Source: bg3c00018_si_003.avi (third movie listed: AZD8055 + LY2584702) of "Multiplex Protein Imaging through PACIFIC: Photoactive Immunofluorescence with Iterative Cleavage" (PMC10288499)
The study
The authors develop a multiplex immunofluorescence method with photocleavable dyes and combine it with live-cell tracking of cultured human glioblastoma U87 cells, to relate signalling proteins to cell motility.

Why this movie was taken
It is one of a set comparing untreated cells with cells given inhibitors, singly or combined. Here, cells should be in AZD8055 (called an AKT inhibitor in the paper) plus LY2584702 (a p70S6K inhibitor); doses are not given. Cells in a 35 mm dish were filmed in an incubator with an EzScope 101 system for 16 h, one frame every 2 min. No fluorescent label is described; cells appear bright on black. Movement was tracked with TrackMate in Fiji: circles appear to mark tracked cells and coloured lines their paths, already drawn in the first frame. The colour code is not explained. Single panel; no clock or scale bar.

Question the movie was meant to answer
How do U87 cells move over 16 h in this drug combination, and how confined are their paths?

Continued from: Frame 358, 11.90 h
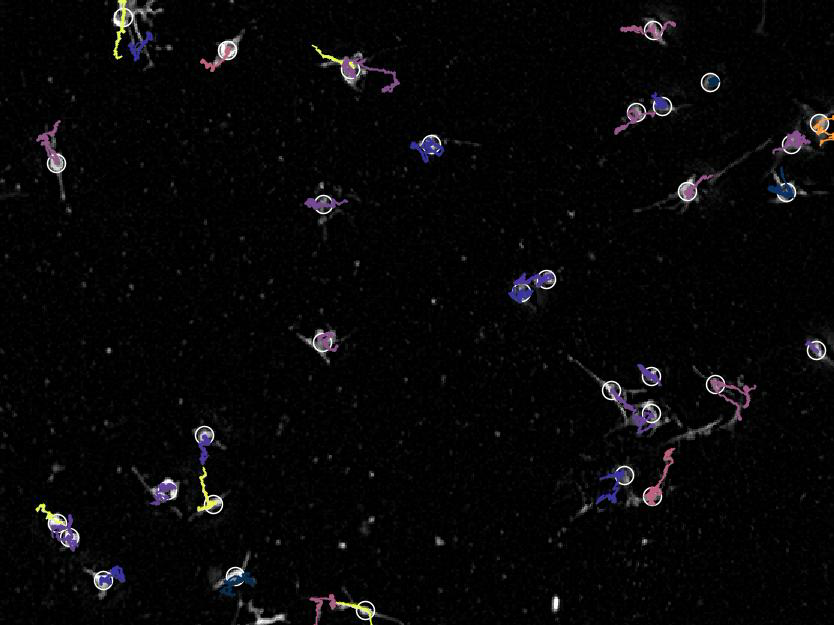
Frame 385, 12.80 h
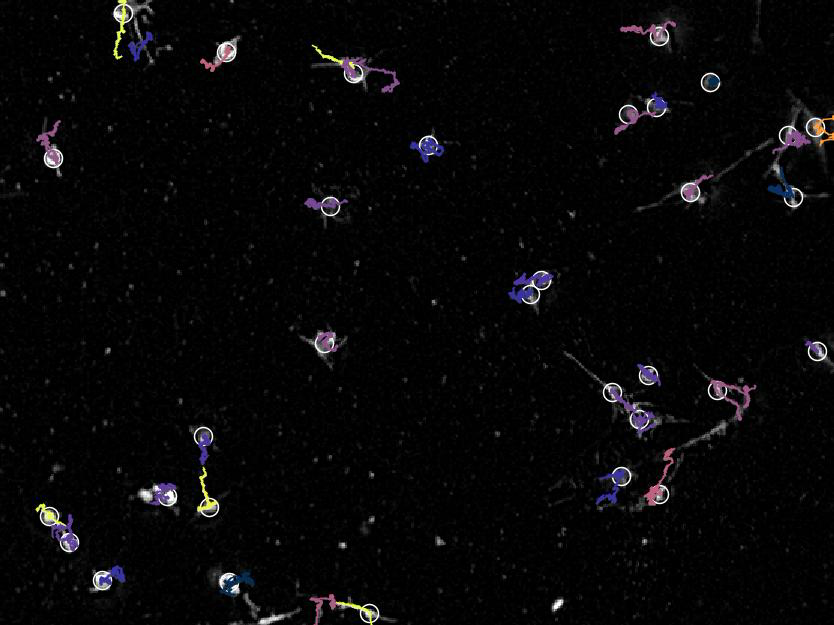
Cells continue to let go and re-form contacts, with gains of about a body width at most. At lower left, the two bodies tracked side by side since about 11.7 h move steadily apart, mainly as the upper one travels away, and both look dimmer by the end. Separation and re-spreading after division would fit this well, and the idea gains some support, but two overlapping cells parting remains possible because I saw no furrow.

To their right, a compact cell keeps its upper process until about 12.3 h, then loses it and becomes two bright lobes, only one circled. Contraction, early division or a second cell could each explain that. The cell near the left edge shortens its lower process after 12.3 h and its body shifts the other way, probably rear release undoing its recent small advance. Near the centre, two neighbours draw closer after about 12.5 h, while the elongated upper-right cell stays anchored. Contractility thus persists; the inhibitors' effect remains unresolved.

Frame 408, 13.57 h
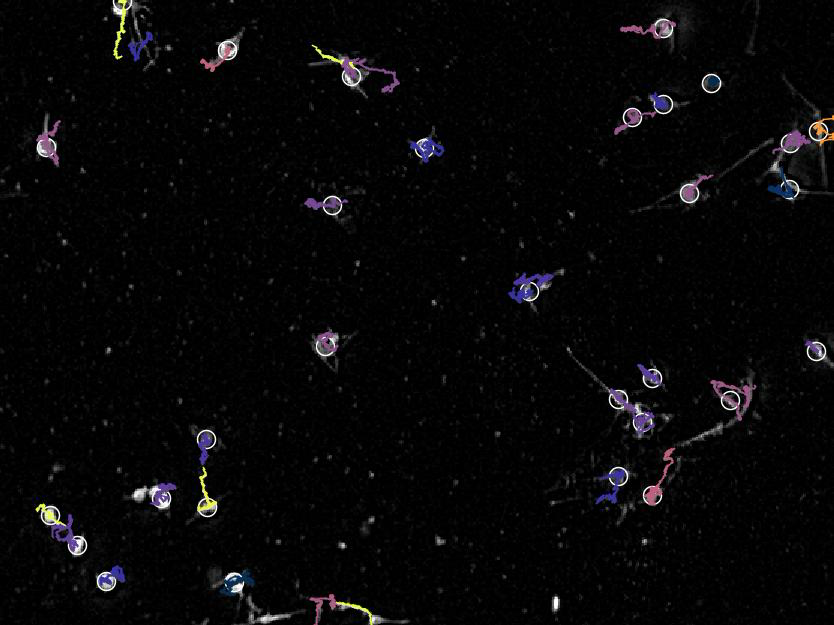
The cells keep generating force, but several now reverse, so movement adds little net distance. The cell above and to the right of the curved cell shows this best: its compact body moves steadily by nearly a circle width back toward the interior of its looped path, supporting the earlier idea of real travel with poor directional persistence. The cell near the upper left edge also turns back along its track, with a process now ahead of it, probably as a new front takes over. The elongated upper-right cell stays stretched and still, probably held by balanced adhesions.

At lower left, the possible daughters stop separating, while the two bright lobes beside them persist at similar spacing. That makes brief contraction less likely, but doesn't distinguish two cells from division.

Near the centre, one of the two circles drops out, yet two bright bodies remain side by side, each with a process pointing outward, so two abutting cells fit best. At the top left edge, the bright body that has been withdrawing reaches the field boundary and passes out of view, and another cell leaves at the bottom edge. Some travel therefore continues; any inhibition needs controls.

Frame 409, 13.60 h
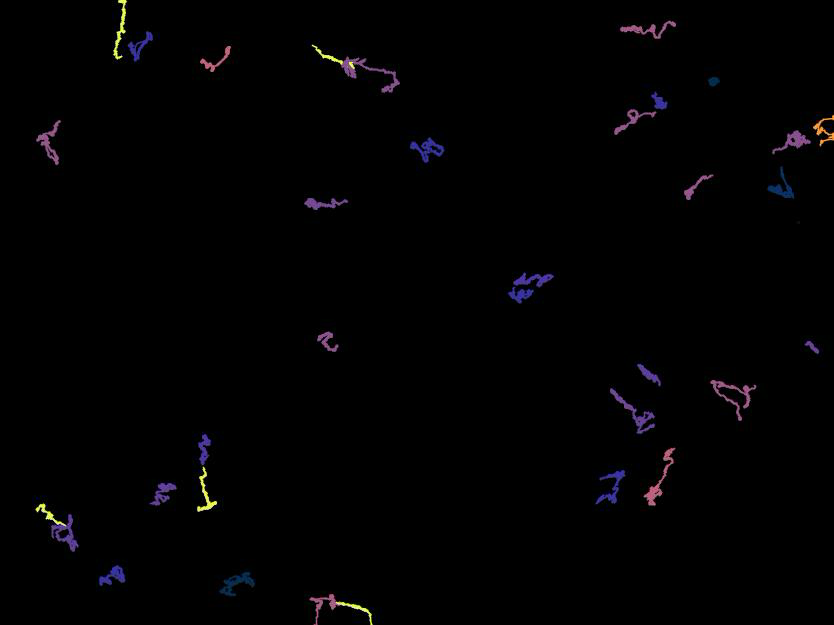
The cells' behaviour over these two minutes is unrecorded: every U87 body, process and background speck vanishes together, as in the two earlier blanks, so this is almost certainly a lost exposure, not death or detachment.

The uncovered paths help explain two cells. The elongated upper-right cell last sat in a small knot at one end of a short, nearly straight path, so it probably shifted once along its own axis and then stayed anchored, its long processes balancing each other. The cell above and to the right of the curved cell follows a wide, open loop, confirming travel that turns back on itself.

At lower left, the upper possible daughter's path runs outward from the edge of its neighbour's tangle. That would suit division or two overlapping cells parting, so it doesn't settle the matter. None of this isolates the inhibitors' effect.

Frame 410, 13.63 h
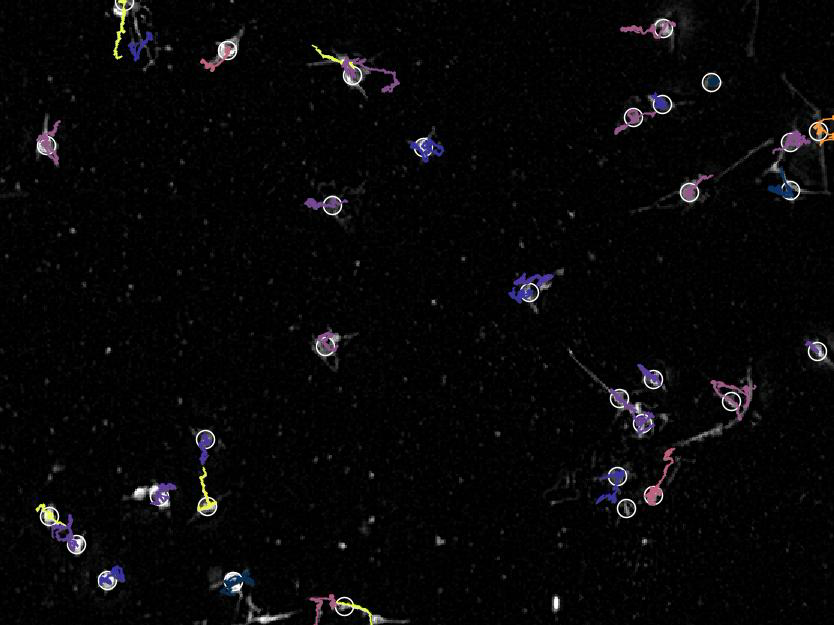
The U87 cells are again visible, attached and near their last known positions, so this third blank was also a lost exposure. No cell jumps, and the missing image leaves any finer movement unmeasured.

The elongated upper-right cell supports the anchoring idea directly: its body sits in the knot at one end of its path, with thin processes reaching out on opposite sides. Adhesions along both arms probably balance actomyosin tension, so a strongly polarised shape yields almost no travel.

The cell above and to the right of the curved cell now has a long, curved process running along the outer side of its loop and well beyond it. That process is continuous with the band that grew out from the lower-right group, so it probably does not belong to this cell. The cell's body is compact and separate from it, so the loop still reads as crawling rather than a centre shifting inside a spread outline.

At lower left, the possible daughters remain apart and the two bright lobes persist, so division is still unsettled. No drug effect can be read from this interval.

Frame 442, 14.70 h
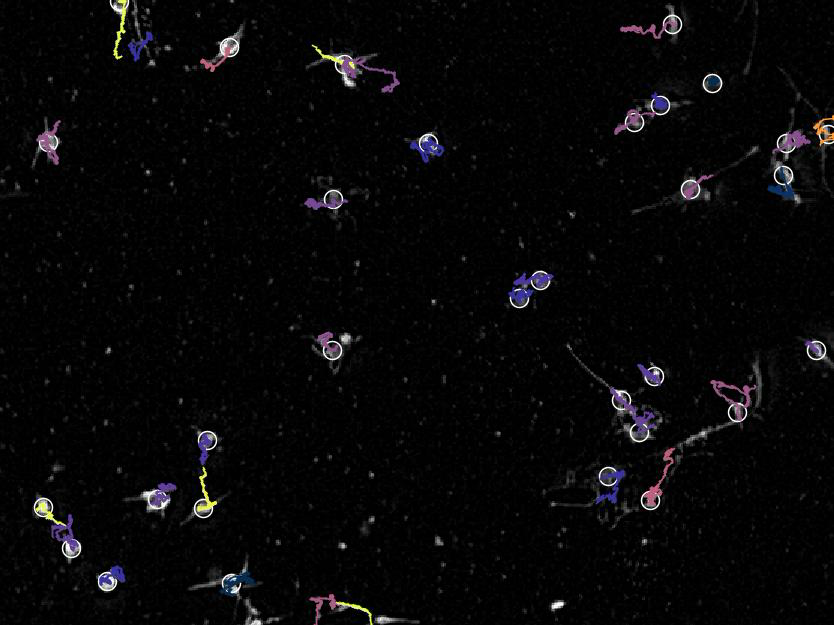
The cells rebuild arms and release old ones, so shape again changes more than position. At lower left, the compact cell near the bottom edge puts out several processes from about 14.2 h, ending spread and multi-armed, probably as actin protrusions gain adhesions. The two bright lobes above it merge into one body with a long arm on one side, while a shorter arm opposite shrinks after about 14.3 h; that favours a single cell contracting and re-spreading, and weakens division there. The possible daughters beside it part slightly further, so their separation had only paused.

At the right edge, a cell's side process fades as its body shifts away after about 14.2 h, probably through adhesion release and contraction. The looped-path cell moves nearly a circle width and meets the bend of the long band beside it, so it may be following that process or beginning to contact its owner.

Near the centre, two circles persist from 14.3 h and the bodies move apart while the outward process disappears, as two abutting cells would do. Drug attribution still needs controls.

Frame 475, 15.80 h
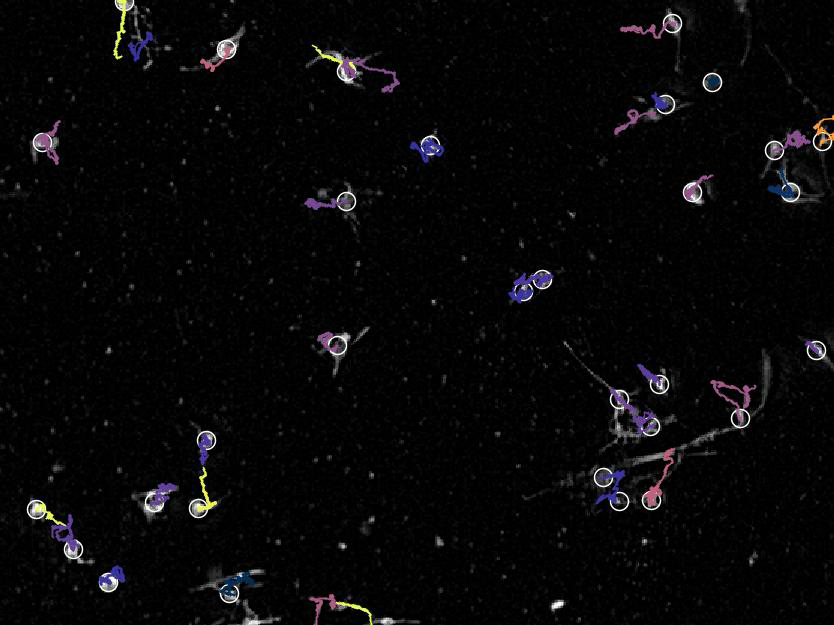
The elongated upper-right cell, stretched for hours, finally lets go at both ends. Its lower arm pulls in first, from about 15.0 h, and is nearly gone by 15.27 h; the opposite arm then shortens steadily, its tip brightening as it is reeled in, until about 15.6 h. The body ends compact and bright but has barely moved. Adhesions at the two tips probably failed in quick succession, so actomyosin pulled both arms in with little net displacement, which supports the earlier idea of opposed tension. Rounding before division is an alternative, but no cleavage is seen.

At lower left, the one-armed cell rounds its body early, but its long arm stays visible and fades only by about 15.5 h. The multi-armed cell near the bottom edge draws its arms into roughly parallel processes as its tracked centre shifts slightly downward. At lower right, the band above the curved cell gains a bright, straight stretch back toward that cell from about 15.2 h, so long processes are still forming or thickening there. Two upper-right neighbours close up and share one circle by 15.6 h, probably a tracker merge. Contractility and protrusion thus persist late under the reported inhibitors; whether travel is reduced still needs untreated cells.

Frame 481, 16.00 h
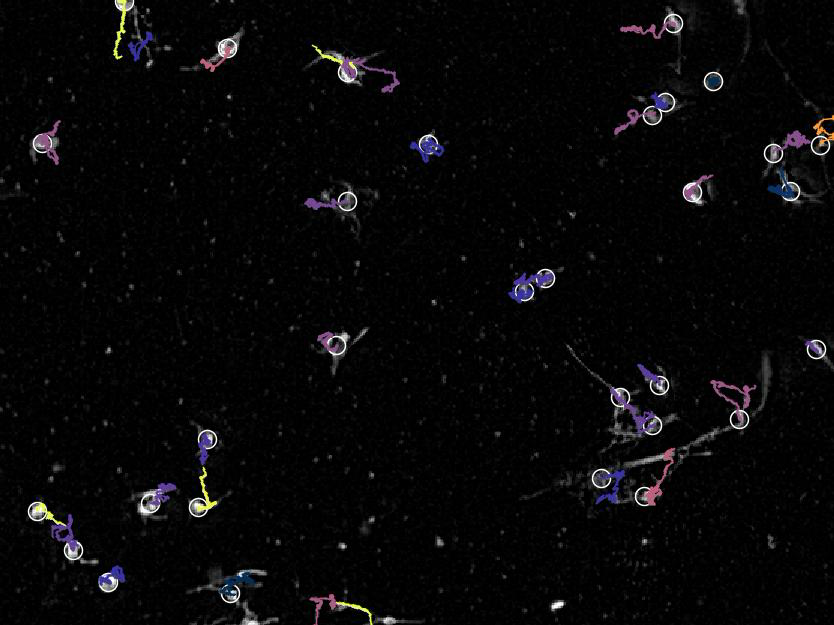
The cells end the run attached and still shaped by tension, with little net movement in these last 12 minutes. The upper-right cell that pulled in both arms stays compact, with no new arm or cleavage. That leaves contraction without travel as the simpler reading, although division could come later.

The two upper-right neighbours regain separate circles from 15.90 h, which supports a tracker merge rather than fusion. At lower right, the tracked centre of the curved cell's neighbour shifts sideways by about a third of a circle width, slowing by the end, while the long processes around it barely change. A nearby circle disappears at the start, so part of this shift may be re-centring within overlapping cells.

Over 16 h, then, most cells kept protrusion and contractility but seldom held one direction, probably because opposing adhesions and short-lived fronts cancelled their traction. Intermittent tracking blurs how confined individual paths really are, and only untreated and single-drug movies can show what the inhibitors contributed.

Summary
U87 cells move when actin-driven protrusions gain adhesions and actomyosin pulls the body after them; balanced adhesions instead stretch the cell in place. Here protrusions turned over throughout, but direction seldom lasted. Shape changed more than position until about 3.3 h; the cell at the right edge reeled in a long process within the first 0.10 h. By 4.7 h some cells were travelling: the curved cell's neighbour at lower right moved down its path, then stalled after about 5.3 h, while two cells near the top converged and overlapped by 6.47 h. From 7 to 15 h cells repeatedly grew arms, lost them and shifted back, probably as adhesions failed under contraction. At the top left edge a bright body withdrew by about three circle widths and left the field by 13.57 h. The elongated upper-right cell stayed nearly still between long opposed arms, then withdrew both from about 15.0 to 15.6 h and remained compact to 16.0 h. No cleavage was clear, so division at lower left, suspected from 11.2 h, is unproven. Three whole-field blanks (0.30, 1.23 and 13.60 h) were imaging gaps.

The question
Partly answered. Cells move intermittently, and most paths are confined: of 28 bodies tracked for most of the run, 24 ended within two circle widths of their start (median 1.1), and the median greatest span of a path was 1.7 widths. Confinement is uneven, since the curved cell's neighbour ended about three widths away and other cells crossed the field edges. There is no scale bar, so no calibrated speed, and split or merged tracks and overlapping cells blur individual paths.

Other movies of the set, identified only by file order, give a rough comparison in the same units. Over 8 h the median net shift was 0.7 widths here and 1.4 in the first control, and controls had more far-travelling cells; over 16 h the difference from that control (1.1 against 1.6) was not clear-cut. The LY2584702-only movie looked as confined as this one (0.95), whereas the AZD8055-only movie had longer paths (3.2). Confinement therefore goes along with the p70S6K inhibitor more than with AZD8055 in these fields. That is unexpected, because AZD8055 impaired U87MG migration elsewhere [PMC10148843]. With one movie per treatment, an assumed common circle size, unconfirmed labels and unknown doses, cause is not shown.

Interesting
1. The elongated upper-right cell keeps long arms without travelling (7.93, 13.57 h), then retracts both and stays put (16.00 h). Opposed adhesion could limit motility more than lack of protrusion. The observation is fairly certain, the mechanism a guess. Image paxillin and actin, measure traction, and sever one arm by laser: the body should recoil toward the other.

2. At lower right, processes lengthen between several cells from about 7.9 h, join into a band, and persist to 16.00 h; the cell with the looped path ends up on the band's bend. They could be tethers or intercellular links resembling tumour microtubes [PMC7226329]. Confidence is low, because ownership and contact are unclear. Label cells in different colours with membrane and microtubule markers, and test for dye or calcium transfer.

3. The two cells that meet near the top still share one circle at 16.00 h. Contact may stabilise or arrest them, but crowding, chance or tracker merging could look the same. Confidence is low. Use nuclear labels, compare many encounters with simulated random ones, and block N-cadherin.

